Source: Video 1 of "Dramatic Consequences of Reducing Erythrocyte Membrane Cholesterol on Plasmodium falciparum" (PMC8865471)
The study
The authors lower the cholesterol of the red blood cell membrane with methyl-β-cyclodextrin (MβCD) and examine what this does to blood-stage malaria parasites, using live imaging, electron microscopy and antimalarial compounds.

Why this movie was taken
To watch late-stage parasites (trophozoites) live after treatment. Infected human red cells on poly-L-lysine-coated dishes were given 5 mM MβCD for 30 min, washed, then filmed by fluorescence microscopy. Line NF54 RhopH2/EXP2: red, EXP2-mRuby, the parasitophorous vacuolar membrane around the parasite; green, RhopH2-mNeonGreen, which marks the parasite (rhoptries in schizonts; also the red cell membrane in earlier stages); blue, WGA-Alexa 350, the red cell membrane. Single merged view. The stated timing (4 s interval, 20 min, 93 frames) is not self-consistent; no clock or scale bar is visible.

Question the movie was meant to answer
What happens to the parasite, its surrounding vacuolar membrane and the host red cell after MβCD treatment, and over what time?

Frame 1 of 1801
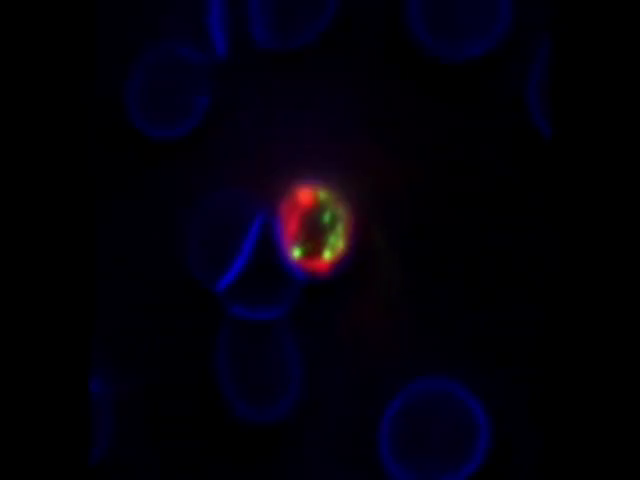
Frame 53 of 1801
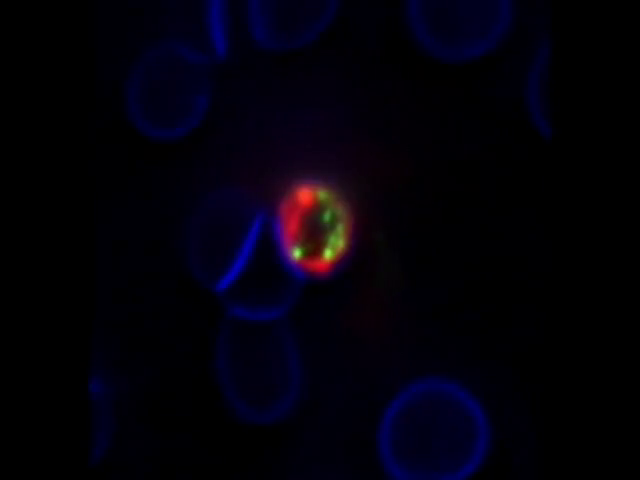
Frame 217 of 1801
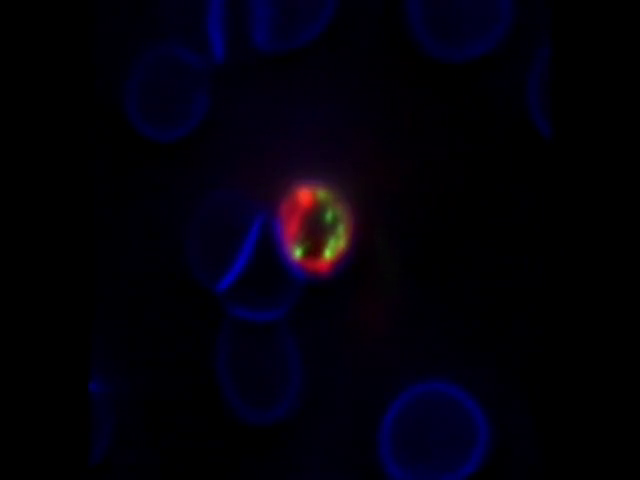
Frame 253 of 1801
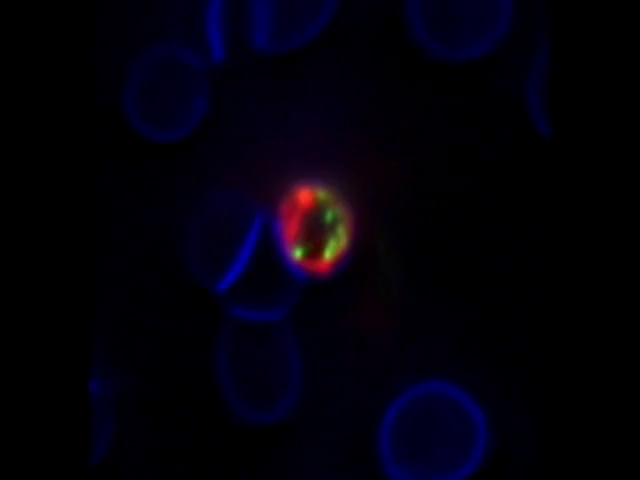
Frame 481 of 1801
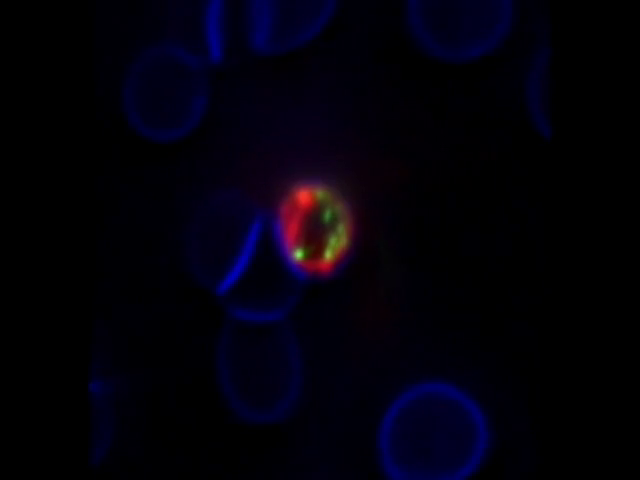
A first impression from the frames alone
EXP2 hot spots in the enclosed vacuole match the remnants left in the host. Seen: the bright end focus and the opposite EXP2 patch are present from frame 1. After exit, two EXP2 foci remain at nearly those places and persist to the end, moving with the host rather than with the parasite. Both lie near the ends of the host's contact with the pale neighbour. Inference: these may be PVM extensions or membrane contact sites already anchored to the host membrane or skeleton, so that they tear off when the parasite leaves. Strongly curved corners that trap membrane are an alternative.

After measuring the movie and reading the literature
Vacuole bright spots mark where membrane stays behind
In the one filmed red cell that left scraps, two of three bright patches on the membrane bag around a malaria parasite ended up close to the two scraps left in the host after the parasite was pushed out, but whether they were fastened to the host beforehand cannot be told.

What cannot be decided comes first. The claim that bright EXP2 places are pre-attached to the host needs many cells, 3D and membrane markers; none exist here. The usable count is one cell: 2 of 3 clean EXP2 peaks match the two remnants, in 1 of 2 filmed exits. The other exit (Video 2, cytochalasin D first) left none, although an implanted spot of 5% brightness would have been detected.

In this cell the first reader's picture is largely right. The file holds 37 real pictures, about 4 s apart, and is the movie of Fig 2A. Two EXP2-rich places at the ends of the vacuole are there from the first picture, and two EXP2-only spots are in the emptied host at the end. The upper one is followed through exit in steps of 5-7 px while the parasite moves ~50 px. Afterwards both spots follow the host's translation (r=0.83, 0.72), not the parasite's (0.24, 0.14). About 12% of the visible EXP2 signal stays behind.

Several measurements go against a simple mapping. A left band brighter than the lower patch just before exit leaves nothing, and the lower spot is a fading broad patch that becomes compact only at exit. Chance alone gives both matches in 6-11% of cases.

Motion does not settle attachment. In the 80 s before exit the EXP2 pattern turns about 9 degrees, and so do the RhopH2 puncta in the parasite. I first took the host to be still. An added test shows that it turns the same way by less: its contact limb by 4.7 degrees, its WGA rim by 2-4 after bleed correction. The spots therefore go with the parasite more than with the host, but a partly turning, loosely attached host remains possible. After exit the line between the spots and the contact limb turn in opposite directions, so the spots are not rigidly fixed to that contact either.

The simplest account is that thick or folded vacuole membrane lags at the poles, is pinched off and is trapped in the host; the lower scrap keeps a thin tether. That mechanism is inferred, and a specific role of cholesterol loss is untested.

The paper already reports vacuole membrane tethered to the host, using this cell. One of four parasites in Fig S1 has outside blobs, and an untreated trophozoite in Fig 1C has an EXP2 bump. Patchy EXP2 is normal (PMC7393353); EXP2 extensions and vesicles are known (PMC4518229). What is left is the single-cell mapping and the turning: modest, and needing repetition.

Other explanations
(1) Foci already anchored to host membrane or skeleton, ~25% (raised after the added test). For: continuity, constant separation, translation with host after exit, and the host limb turning the same way before exit (4.7 degrees) and snapping back at exit (5.9). Against: foci and puncta turn about twice as far as the host; after exit axis and limb turn in opposite directions. If host, vacuole and parasite are loosely coupled and turn together, rotation cannot decide.
(2) Pre-formed tubulovesicular or PVM extensions overlying the vacuole in projection, ~12%. For: EXP2-positive tubules and detached vesicles in P. berghei (PMC4518229); the untreated trophozoite in Fig 1C has an EXP2 bump. Against: none resolved here before exit; single plane.
(3) Coincidence, remnants forming at host corners regardless of earlier foci, ~10%. For: 6-11% chance match, unmatched left band, none in Video 2. Against: upper focus followed in 5-7 px steps.
(4) Imaging artefact, <3% for existence: remnants lack comparable green or blue and are in Fig 2A. Richardson-Lucy deconvolution may sharpen them.

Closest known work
Nearest: PMC8865471 (source, opened) reports PVM tethered to the host after expulsion, with this very cell. Left as new: only the one-cell mapping from two earlier foci to the two remnants and the pre-exit turning. PMC7393353 (opened by passages): EXP2 in patches covering ~50% of the PVM, so uneven EXP2 is normal; no exit studied. PMC4518229 (opened by passages): EXP2 in motile PV tubules, loops, detached vesicles in P. berghei; no expulsion. PMC5824807 (opened by passages): P. berghei gametocyte egress, PVM becomes freely moving vesicles in the host, sometimes left opposite the pore; natural egress. PMC13183284 (opened by passages): EXP2-mRuby3 live P. falciparum egress, PVM ruptures at one site; no mapping to earlier foci in passages read. PMC4058088 (abstract only): cholesterol gradient across PVM/TVN.

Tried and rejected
My earlier statement that the host contact is nearly still before exit was wrong for orientation: it shifts only ~2 px but tilts 4.7 degrees. The 6-degree WGA-rim turn was replaced by bleed-corrected 2-4 degrees. First green-puncta fit (-2.9) rejected: three tracks collapsed onto one spot. Brightness as predictor rejected (left band). Post-exit correlation repeated on the limb alone to avoid red bleed; held. Tests not possible here: many cells, 3D, untreated exits, co-labelling of TVN or Maurer's clefts, tomography.

